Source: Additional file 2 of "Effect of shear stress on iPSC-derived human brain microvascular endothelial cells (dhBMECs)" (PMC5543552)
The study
The authors derive brain microvascular endothelial cells from the BC1 human induced pluripotent stem cell line, grow them as confluent monolayers in microfluidic channels coated with fibronectin and collagen IV, and compare static culture with flow at 4 or 12 dyne cm−2, measuring cell shape, movement, division and apoptosis.

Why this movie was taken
It is the 12 dyne cm−2 example, a level chosen to represent capillaries; companion movies show 4 and 0 dyne cm−2. Single panel, phase contrast, 10× objective, no fluorescent marker. Images were taken every 20 min. The printed clock (hh:mm) runs from −06:00 to 41:20; flow is raised stepwise during the 6 h before time zero, when the maximum flow rate is reached, and is then held. The paper takes positive x as the flow direction; no arrow is printed in the frames shown. Scale bar 200 µm.

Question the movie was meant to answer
How do the shape, orientation, movement, division and loss of cells in the monolayer behave over time under this shear stress?

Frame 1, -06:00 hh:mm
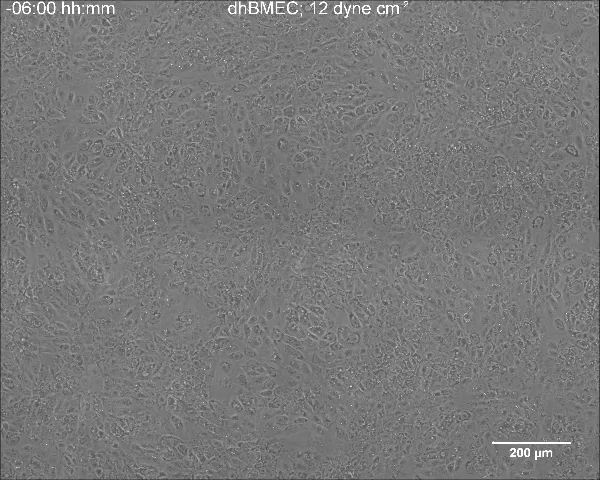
These endothelial cells, derived from human iPSCs, model the lining of brain capillaries: a single sheet in which each cell grips fibronectin and collagen IV through integrins and seals to its neighbours with VE-cadherin and claudin-5-rich tight junctions. The sheet keeps its barrier only if cells that die or leave are replaced by division or by neighbours spreading, without gaps opening. Flow drags on the apical surface, and in other endothelia that force is sensed through junctional PECAM-1/VE-cadherin/VEGFR2, integrins, ion channels and the glycocalyx, which remodel actin; many large-vessel endothelial cells then elongate along the flow. The experiment asks whether brain-type cells do the same, and how 12 dyne cm⁻² affects their movement and turnover.

Now, at the start of the ramp, the cells form an essentially continuous sheet with no common axis. Compact, rounded-polygonal cells with granular cytoplasm around the nucleus sit beside spindle-shaped ones, which line up only with near neighbours, probably through crowding and contact. The smooth, pale patches between crowded areas are probably very thin, spread cells, though phase contrast alone cannot exclude small gaps. Small bright specks may be debris or vesicles; I see no clear dividing pairs, and a single frame cannot give division or death rates.

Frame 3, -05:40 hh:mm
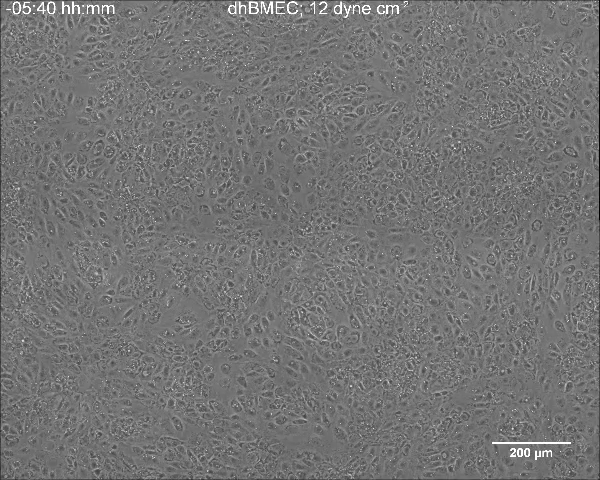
The monolayer holds its arrangement through these first 20 minutes of the ramp: recognisable cells, including the tightly apposed pair near the centre and the large rounded cells around it, keep nearly the same positions and neighbours, so their adhesions to matrix and to each other are coping with the early, low flow. In other endothelia, calcium and nitric oxide signals follow flow within seconds to minutes, whereas actin remodelling and reorientation take hours, so a sheet that still looks unaligned is expected and says nothing yet about whether these cells can align.

Cell borders and nuclei look crisper across the whole field at once, which fits better focus or image encoding rather than cells contracting or thickening. The clearer view shows well-spaced oval nuclei within some smooth areas, supporting the idea that thin, spread cells cover much of them, though small gaps remain possible. I cannot identify a division or cell loss here.

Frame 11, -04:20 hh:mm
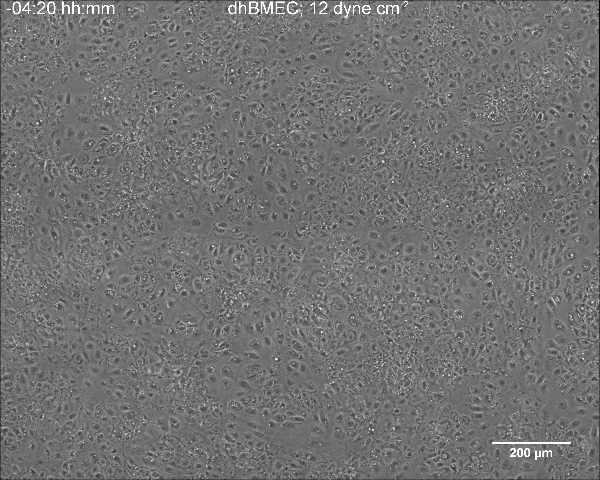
The cells appear to be flattening and becoming less spindle-shaped as flow rises, the opposite of early elongation. Over these 80 minutes many narrow, bright-edged cells lose their sharp outlines, and rounder profiles with plain oval nuclei take their place. In phase contrast, weaker edge halos fit cells that are lower and more closely merged with their neighbours. Shear is not needed for this: cells in the static companion movie lose their spindle form over the same 80 minutes and to a similar degree. Probably actomyosin tension is easing and lamellae are spreading as the sheet settles after handling or a medium change common to both channels. Focus drift could add to the fading, but it would not by itself turn spindles into rounder cells.

Recognisable cells keep roughly their places and neighbours, so the sheet is reshaping with little net migration. Nuclei stand out more clearly in the smooth patches, strengthening the case for thin cells there. Granules are more conspicuous in crowded areas, possibly vesicles or debris. One small bright body low in the central sheet persists for about 40 minutes, but I cannot tell a rounded cell from debris, and no division or extrusion is clear.

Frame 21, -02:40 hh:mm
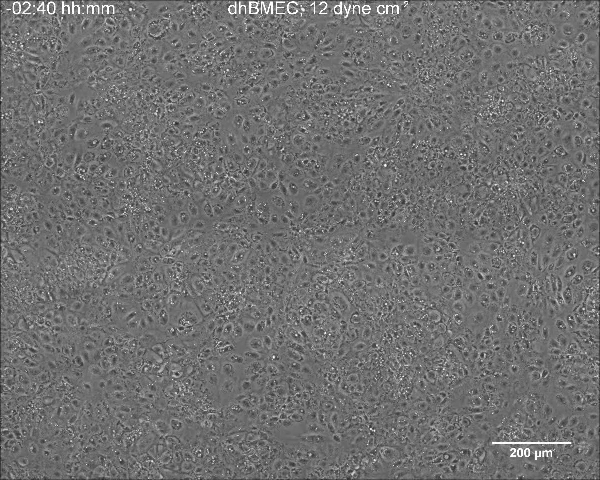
The monolayer is rearranging locally without yet adopting a flow axis. Over these 100 minutes, granular clusters and many large oval cells stay recognisable near their starting places while nearby cells shift slightly and change outline. Small whole-field shifts between frames are not migration. Most neighbour contacts and matrix adhesions are therefore probably holding as the shear rises, with lamellae and junctions adjusting around them.

Elongated cells in the upper sheet fan around a smooth patch instead of sharing one direction. That suggests local crowding or tension, perhaps pulling or spreading toward the thinner region, still outweighs any directional cue from flow. The flattening noted earlier slows.

Near the left edge, neighbours gather around one point: a bright border between two crowded cells gives way at about −03:00 to a compact, bright-ringed cell some 20 µm across, with borders radiating from it. This cell is probably being squeezed upward or shrinking, as in early extrusion, though rounding for division is possible.

The small bright body low in the central sheet remains near the same spot. Its persistence makes ordinary mitotic rounding less likely and favours adherent debris or a dying cell. No gap opens.

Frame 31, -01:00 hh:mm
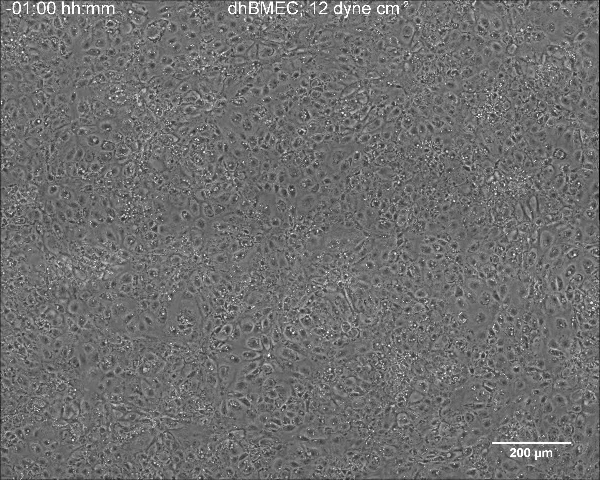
The monolayer is now deforming in small, separate neighbourhoods, and the strongest shape changes ignore the flow axis. Beside a granular cluster on the right, a few cells that were indistinct rise into long, parallel fingers over about 80 minutes, lying nearly across the paper's x direction. Other narrow cells appear in the central sheet at a similar steep angle, and lower down, cells splay around a common point. Such star-like groups suggest local traction, with actomyosin pulling through cadherin junctions toward a focus, or cells squeezing past crowded neighbours.

The ringed cell near the left edge keeps its form until −02:00 and is gone at −01:40, with neighbouring borders converging on its place and no hole left. This is the best candidate so far for a cell leaving the sheet while neighbours close in, although a cell that respread within 20 minutes would look similar.

The earlier fan in the upper sheet loosens, and rounder cells occupy much of its place, so these patterns are transient rather than first steps toward alignment. Granular clusters stay put, so cell rearrangement remains local. The sheet still looks continuous; I cannot confirm a division, and 20-minute sampling could miss brief ones.

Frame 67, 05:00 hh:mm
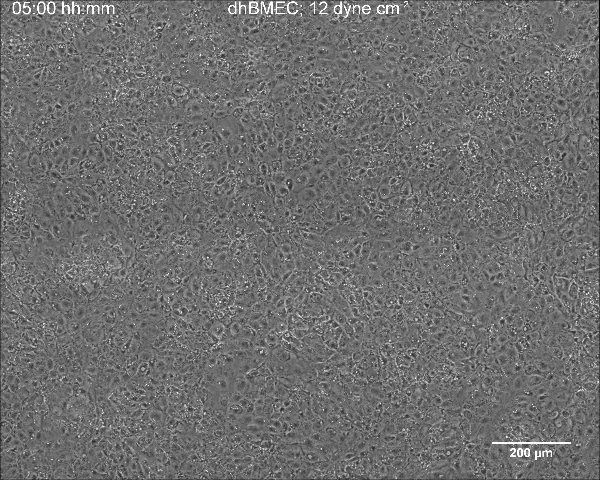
Five hours into full shear, the sheet has become more even in texture but shows no common alignment with flow. The long fingers beside the granular cluster and the star-like groups lose most of their relief, largely within about two hours of the ramp's end, and compact polygonal cells with short, irregular borders fill much of the area; two short fingers are still traceable at 05:00. This supports the earlier reading that they were transient: local tension probably relaxed as junctions and actomyosin rearranged, or neighbours spread into the crowded spots.

Large rounded cells and smooth patches are also less distinct: low-texture areas shrink from roughly 7–8% of the field early in the ramp to about 4%. Thin and crowded regions are therefore probably evening out through spreading and neighbour exchange. The static companion evens out just as much by this time, so shear need not drive it. The central group of dark cells and the left granular cluster stay near their places, so net migration remains small.

The bright body low in the central sheet is still attached near its original place after some ten hours, which favours inert debris or a dead cell held on the surface. No gap opens visibly, and I cannot confirm a division or extrusion.

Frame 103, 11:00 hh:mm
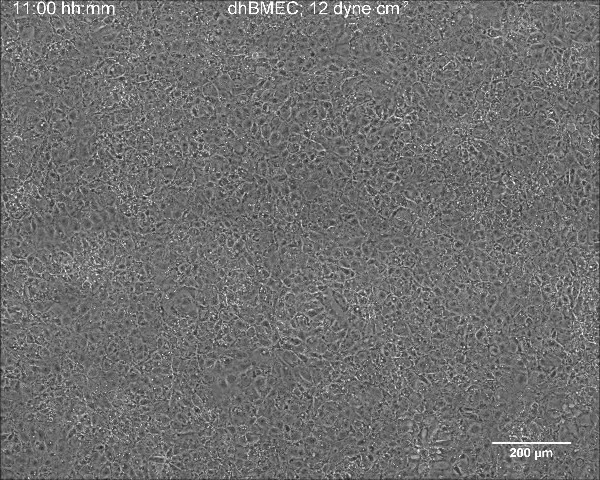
The sheet is continuing to even out rather than aligning with flow, 11 hours into full shear. The dark oval cells that stood out in the left and central sheet lose contrast, largely by about 08:00, and low, closely fitted polygonal cells with fine, irregular borders take over. The cells are probably sharing space through spreading and junction remodelling, although focus may contribute to the fading; division could also add cells, but I cannot count them reliably.

Local tension has not disappeared. From about 08:20, cells low in the right half of the sheet rise and organise into a star, clear by 09:00, with bright-edged, elongated cells radiating from a common centre, and it is still present at 11:00. A small bright sphere beside it was already there when the movie began and barely moves, so it is attached debris or a dead cell rather than one rounding within the star. Short parallel fingers also lie in the lower central sheet, steep to the x axis. A focus of actomyosin pulling or crowding could explain both, so such patterns recur rather than belonging only to the ramp.

The left granular clusters stay nearly in place, arguing against bulk movement downstream. I see no lasting gap and cannot confirm a division or extrusion.

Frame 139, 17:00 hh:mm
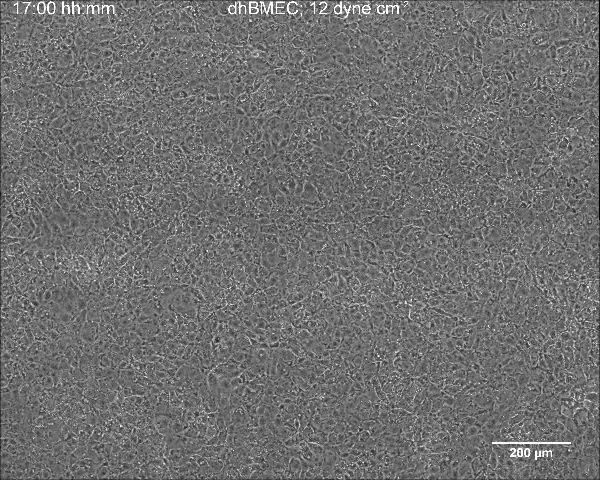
The monolayer keeps remodelling in short, local episodes while its overall pattern stays unaligned, 17 hours into full shear. The star low in the right half still has bright arms at 12:00, is reduced to a few edges by 13:20 and is gone by about 14:00, so it lasted roughly five hours. Cells in the lower central sheet splay around a shared region from about 12:00, a compact star stands close by at 16:00, and by 17:00 polygonal cells take over that spot. Such turnover fits actomyosin tension building and then relaxing as junctions remodel. Closure around a departing cell could also make a rosette, but I cannot see a cell leave.

Granules on the right become less conspicuous, while the left granular cluster fades somewhat but stays in place, again arguing against downstream drift of the sheet. Near the lower right edge a group of bright-edged cells begins to rise at about 15:20 and is still raised at 17:00. More than an hour and a half is long for mitotic rounding and the cells change together, so local crowding or contraction is the likelier cause. The sheet still looks continuous, and I cannot confirm a division or a loss.

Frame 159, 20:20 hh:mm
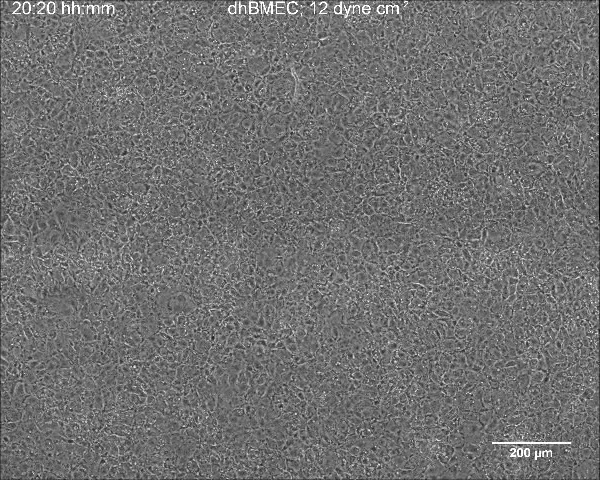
The monolayer continues to remodel locally at 20 hours of full shear: compact polygonal cells still form a continuous sheet with no shared flow axis. The bright-edged group near the lower right edge subsides gradually, still traceable at 18:20 and no longer raised by 19:00. With no gap and no paired daughters, these cells most likely flattened back into the sheet after some three hours, although loss of one among them cannot be excluded.

A bright, slightly curved strand roughly 80–90 µm long appears in the upper central sheet between 18:40 and 19:00 and is still there at 20:20, lying almost across the x direction. It looks like two parallel lines. It could be a raised border where crowded cells press together, a stretched or partly lifted cell, or a fibre caught on the surface; its arrival at full length within 20 minutes favours the last. Cells beside it stay packed.

The left granular cluster fades further without moving downstream, so the granules may be dispersing or being cleared while the cells beneath hold their place.

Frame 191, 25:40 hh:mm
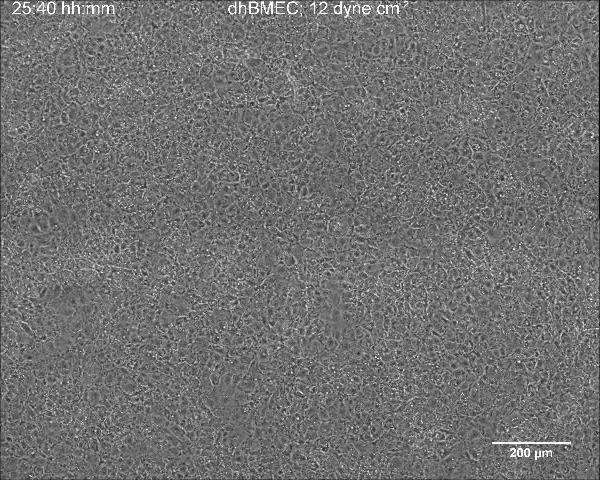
The sheet is still exchanging space between thin and crowded cells without taking up a flow axis, nearly 26 hours into full shear. In the lower central sheet, a site that has held thin, spread cells since the start of the movie becomes smooth again by 23:00, after being more textured at 17:00–21:00. A second, new smooth patch opens roughly 300 µm away, faint from about 21:00 and distinct by 24:40, while compact polygonal cells persist around both. Probably a few cells there are spreading very thin as neighbours contract or shift, perhaps covering space left by a departing cell, though I see no cell leave and cannot exclude small gaps. Across the whole field such areas stay at about 1–2%, so the early evening-out has levelled off. Borders look softer overall by 25:40, which may be partly focus.

The strand in the upper central sheet stays in place and remains traceable as a double line through 25:40. Holding its position across the flow for over six hours means it is anchored, whether as a raised border, a stretched cell or a trapped fibre. Granules on the right also stay put, so net drift remains small. No division is identifiable.

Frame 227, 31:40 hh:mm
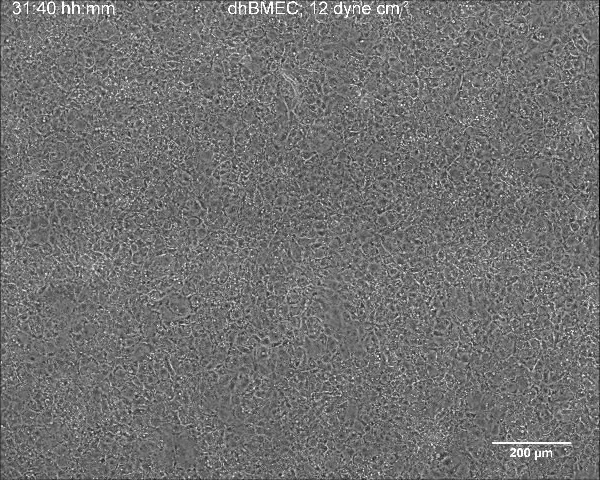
The monolayer keeps a few thin neighbourhoods among crowded ones, and nearly 32 hours of full shear have still produced no common axis. Both smooth patches in the lower central sheet hold their places through this interval. Textured, polygonal cells encroach somewhat, so the patches look less distinct by 31:40, but neither fills in, and the lower one extends slightly toward the lower edge. Stability over many hours fits thin, well-spread cells held flat between crowded neighbours; the patches did not grow into widening gaps, although small openings cannot be excluded.

The strand in the upper central sheet stays anchored. By 31:40 it looks like several closely spaced, curved lines, with similar lines in the cells beside it, so cells may be bending or stretching around it; neither a ridge nor a trapped fibre is proven.

Granular clusters on the right change in detail but keep roughly their places, again indicating little downstream drift. I cannot identify a division or extrusion.

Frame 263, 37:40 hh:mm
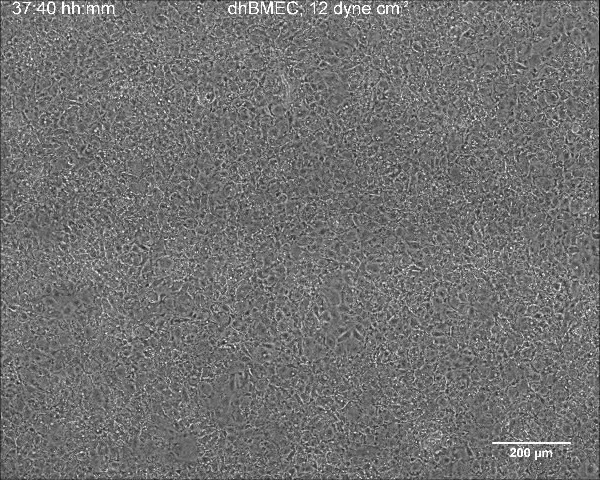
The monolayer is still remodelling in small neighbourhoods, with no flow axis after nearly 38 hours of full shear. The higher of the two smooth patches in the lower central sheet, open since about 21:00–24:40, closes at about 36:00–37:00, and by 37:40 a small star of dark, elongated cells stands at its former place. Neighbours have probably drawn together over it, by contraction or by closing over a departing cell, though I see none leave. The lower patch persists, with narrow cells bordering it at a steep angle to x, so that site may be lastingly less crowded or more tense; small gaps remain possible.

The strand in the upper central sheet keeps its place and much of its length, and is still a clear double line at 37:40. A ring-edged body near the right margin keeps its place for about four hours, too long for ordinary mitotic rounding and more like a vacuole or an attached, unhealthy cell. In the upper left sheet a dark cell gains a bright rim from about 35:20–36:00 and still has it at 37:40. Around two hours is long for mitotic rounding, so a stressed, dying or squeezed cell is more likely, but I cannot decide.

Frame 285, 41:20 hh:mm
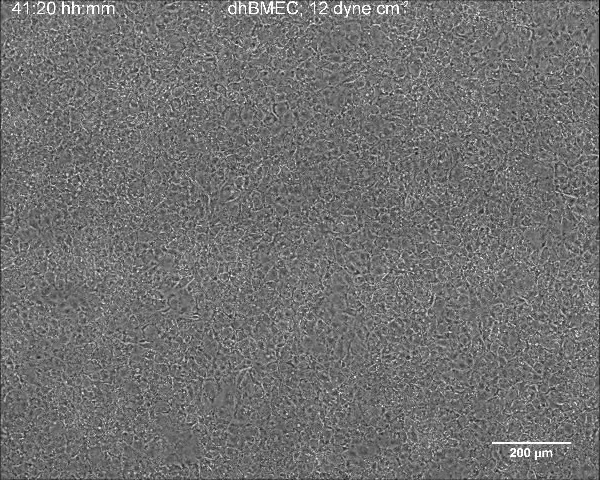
The monolayer ends the movie still remodelling locally and still without a flow axis, after more than 41 hours of full shear. The strand in the upper central sheet is intact at 38:00 and gone at 38:20, leaving no obvious gap. Arriving and leaving each within 20 minutes, after about 19 hours in place, fits a trapped fibre coming free better than a slowly relaxing cell border, though sudden release of a stretched cell is possible. Beside its former site, the sharply curved border around a smooth, rounded cell, already there before the strand left, lasts to the end.

The rim of the upper-left cell fades by 38:20 while a rounded outline remains in place, so it more likely flattened again than left; I see no paired daughters or departing cell. The ring near the right margin fades to a pale disc that stays put.

The dark star dissolves, while slender cells splay beside the lower central smooth patch and around another farther left. Local tension and crowding probably still shape these cells more than flow does. Local movement has slowed to about 2–2.5 µm per hour, from about 5 in the ramp. The static sheet slows equally, so shear is not needed for it, and turnover rates still need cell counts.

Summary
The stem-cell-derived brain endothelial cells form a single sheet held by matrix adhesions and cell–cell junctions. These should let the cells resist flow drag while still changing shape. During the ramp, between −05:40 and −04:20, many spindle-shaped cells flatten and round up, and oval nuclei stand out. Local fans, fingers and stars then form by −01:00 and mostly fade within two hours of full shear. By 05:00 to 11:00, compact polygonal cells with irregular borders have replaced many of the distinct oval cells. Smooth, thin areas shrink from about 7–8% of the field to 4% at 05:00 and under 2% by 17:00, then hold.

The sheet then keeps remodelling in small neighbourhoods. A star low in the right half lasts from about 08:20 to 13:20. One thin site in the lower central sheet persists through the movie, and a second opens by about 24:40 and closes at about 36:00–37:00. Probably local actomyosin tension, crowding and junction remodelling drive these changes. Local movement halves, from about 5 µm per hour in the ramp to about 2.4 at the end, and the pattern as a whole does not drift downstream. At 41:20 the sheet still looks continuous and unaligned.

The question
The movie answers the question partly. Shape and orientation are clearest: cells go from mixed spindle and rounded forms (−06:00) through rounder ones (−02:40) to mostly compact polygons (11:00, 25:40, 41:20). The directional bias of their borders stays near zero throughout; even a 10–20% uniform stretch along x would have shown. In other work, similar cells on collagen IV and fibronectin also lacked a shape response to shear, while on laminin 511 they elongated without aligning (PMC7488267). Movement is local, slows with time and shows no downstream drift; individual cells were not tracked. Division and loss are not answered. I identified no certain division and one candidate loss, a ringed cell near the left edge that vanishes between −02:00 and −01:40 as neighbours close in. Cells are small, crowded and unlabelled, and 20-minute sampling can miss brief events, so rates are not zero.

In the static companion the cells round up, even out and slow down over nearly the same times and amounts, and the 4 dyne cm⁻² sheet also slows and stays without progressive alignment. These changes therefore do not need shear, although one field per condition cannot exclude a small effect.

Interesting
First, spindle-shaped cells round up during the ramp, the opposite of early elongation, and the static sheet does the same. I am fairly sure of both. The cause is probably settling after handling, fresh medium or relaxing tension rather than flow. Imaging for several hours before any medium change or flow, with labelled actin and VE-cadherin, would separate these.

Second, star-like groups form and dissolve over hours, notably from 08:20 to 13:20. They could be foci of actomyosin pull, or rosettes closing around departing cells, as the ringed cell near −02:00 suggests. I am confident they are transient, but their cause is a guess. Traction-force imaging, mild myosin inhibition and a caspase reporter could decide.

Third, one site in the lower central sheet stays thin for the whole movie while most others fill in. It may be less crowded, more tense or poorly coated with matrix. Early on, plain nuclei there show spread cells rather than bare surface; small gaps remain possible later. Membrane and junction labels, matrix staining and local tracer leakage would test this.

